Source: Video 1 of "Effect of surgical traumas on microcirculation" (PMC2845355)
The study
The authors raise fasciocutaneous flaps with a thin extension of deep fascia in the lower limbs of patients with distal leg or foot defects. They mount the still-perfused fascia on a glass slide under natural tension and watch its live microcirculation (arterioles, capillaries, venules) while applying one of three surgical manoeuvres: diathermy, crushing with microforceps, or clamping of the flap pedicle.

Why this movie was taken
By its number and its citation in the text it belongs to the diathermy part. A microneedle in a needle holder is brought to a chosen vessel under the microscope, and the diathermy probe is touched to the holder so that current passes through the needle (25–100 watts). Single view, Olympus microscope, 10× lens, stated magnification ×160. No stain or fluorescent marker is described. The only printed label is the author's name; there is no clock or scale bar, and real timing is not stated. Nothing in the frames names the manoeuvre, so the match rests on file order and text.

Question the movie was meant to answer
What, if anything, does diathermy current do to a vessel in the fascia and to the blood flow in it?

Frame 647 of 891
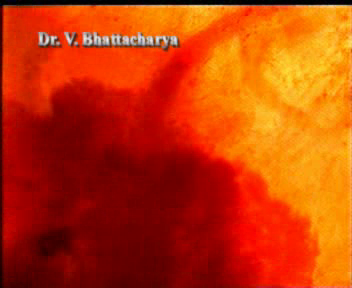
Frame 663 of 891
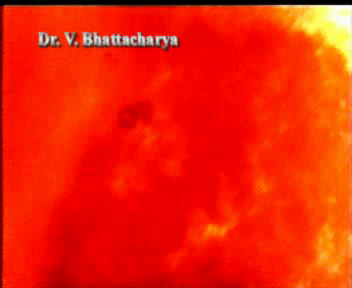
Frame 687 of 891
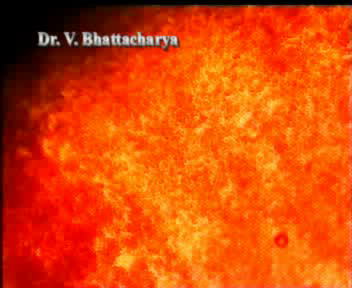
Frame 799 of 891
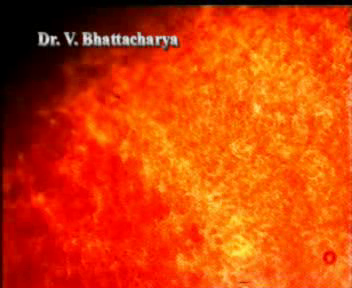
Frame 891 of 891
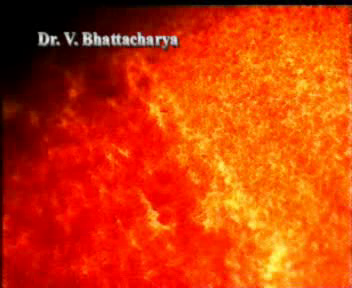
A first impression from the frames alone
Sustained one-way blood streaming with shear and no vessel wall. Dense blood and grains move the same general way throughout, at different speeds. The ring and speck drift slowly together in another direction, which serves as an internal control for movement of the preparation. A tissue sheet moved by an operator would not shear. I infer that this is probably extravascular blood. The background does not say whether it is bleeding under pressure, gravity drainage or a wash film. The notes describe no pause; a beat-to-beat rhythm in speed has not been measured and would help identify the driver.

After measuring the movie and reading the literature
Spilled blood streams past a crushed vessel
In the last shot of one movie, blood streams one way across the whole view at speeds that vary from place to place; the paper already prints this view as blood spilling from a larger vessel crushed by forceps, not as an effect of diathermy.

When a small vessel is torn, its blood leaves the lumen and spreads over the tissue. The first reader saw such a stream in the last shot and asked whether it was flow and what drives it. The tests that would identify the driver, occluding the pedicle or levelling the slide, cannot be run on this file.

The motion is real, in one shot of one movie. After a hard cut at frame 687 the grains move up and left; the field median points upward in 102 of 102 steps. The ring drifts right and down while sharing the field's shake (r=0.96 horizontally). Relative to it, blood moves about 3.7 pixels per two-frame step, upward in all 66 steps for which the ring is in view. The last 36 steps lack that reference, and the speck proved too unreliable to replace it. Shear does not need a reference: with fast and slow regions chosen on half the steps and scored on the rest, it is positive in 102 of 102. Four segments of three other movies and two earlier blood pools give 0.27 pixels or less, against 1.79. Two other segments of the main movie, with vessels in view or during handling, give 0.79 and 0.60, so the index alone does not prove flow.

The extravascular reading is supported but already in print. Figure 3c, 'Spilling out of blood from a larger vessel', is by eye essentially frame 889, and Figure 3b matches about frame 635. The text places both under crushing by forceps and cites Video 3. Figure 2b, the diathermy rent cited with Video 1, is the scene in file 03. All three panels checked point to files 01 and 03 having been exchanged, which is an inference. The background's assignment rested on file order and is very probably wrong, so this shot tells us nothing about diathermy.

The driver stays open. I found no heartbeat rhythm between 0.6 and 2.5 Hz, assuming 25 frames per second. A planted 15% rhythm was recovered 91% of the time in the mean speed and 98% in the shear, but a 10% one only 43% in the mean speed. A strong arterial pulse is unlikely if playback is real time. Venous or damped bleeding and passive drainage fit equally; shear falls somewhat in the last third, while overall speed shows no clear decline.

Searches found nothing closer than the source. This is an ordinary, captioned event with a small measurement added. The useful by-product is the probable exchange of Videos 1 and 3.

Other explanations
The driver, within extravasation: continuing leak versus passive drainage or wicking. I cannot separate them. For drainage: no detected pulse, and shear falls about 17% in the last third. For a leak: camera-frame flow does not decline clearly (2.87, 3.49, 2.62, 2.64, 2.36, 2.81 px/step in six equal blocks), but neither is decisive.

Rivals to extravasation after crushing:
1. Irrigation or wash film carrying blood (about 3%). For: a bubble- or droplet-like ring. Against: dense granular red field; no irrigation in Methods.
2. Flow inside a vessel wider than the field (about 4%). For: faster middle band, slower sides. Against: no wall, fanning directions, caption.
3. Diathermy as the injury (about 2%). Against: the figure matches.
4. Moving tissue sheet, stage pan or refocusing (about 1%). For: common shake is real, and the shear index is raised in two non-stream segments. Against: three-fold smaller there and not consistent; stream positive 102/102 and moves against the ring 66/66.

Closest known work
Nearest paper opened: PMC2845355 (source), same footage and same interpretation; left over here are only the flow measurements and the probable file exchange. PMC3010771 (opened by keyword passages): deep-fascia microscopy, capillaries containing red cells; the passages show no injury or extravasation. PMC6736877 (opened by keyword passages): mouse bleeding as blood loss after tail or liver injury, and platelet thrombi in laser-injured arterioles; the passages show no velocity field of spilled blood. PMC8445961 (not opened, abstract seen): mouse jugular puncture thrombus structure. Bhattacharya 2005 on live fascial microcirculation was seen only in a reference list, not read.

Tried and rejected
Moving sheet or pan: rejected by ring-relative flow (66/66) and held-out shear (102/102). Cardiac rhythm: three traces, none found, with planted-signal tests on two. Spatial SD of residual motion as a flow index: dropped as sole evidence because main 455-493 gave 0.70 px in y, above the stream's 0.48. Speck as a second rigid reference after frame 819: failed, trackers disagree. Diathermy as cause: rejected by figure matching, which was by eye because figures were not on disk. Six literature searches found no velocity field of spilled blood, which does not prove absence.

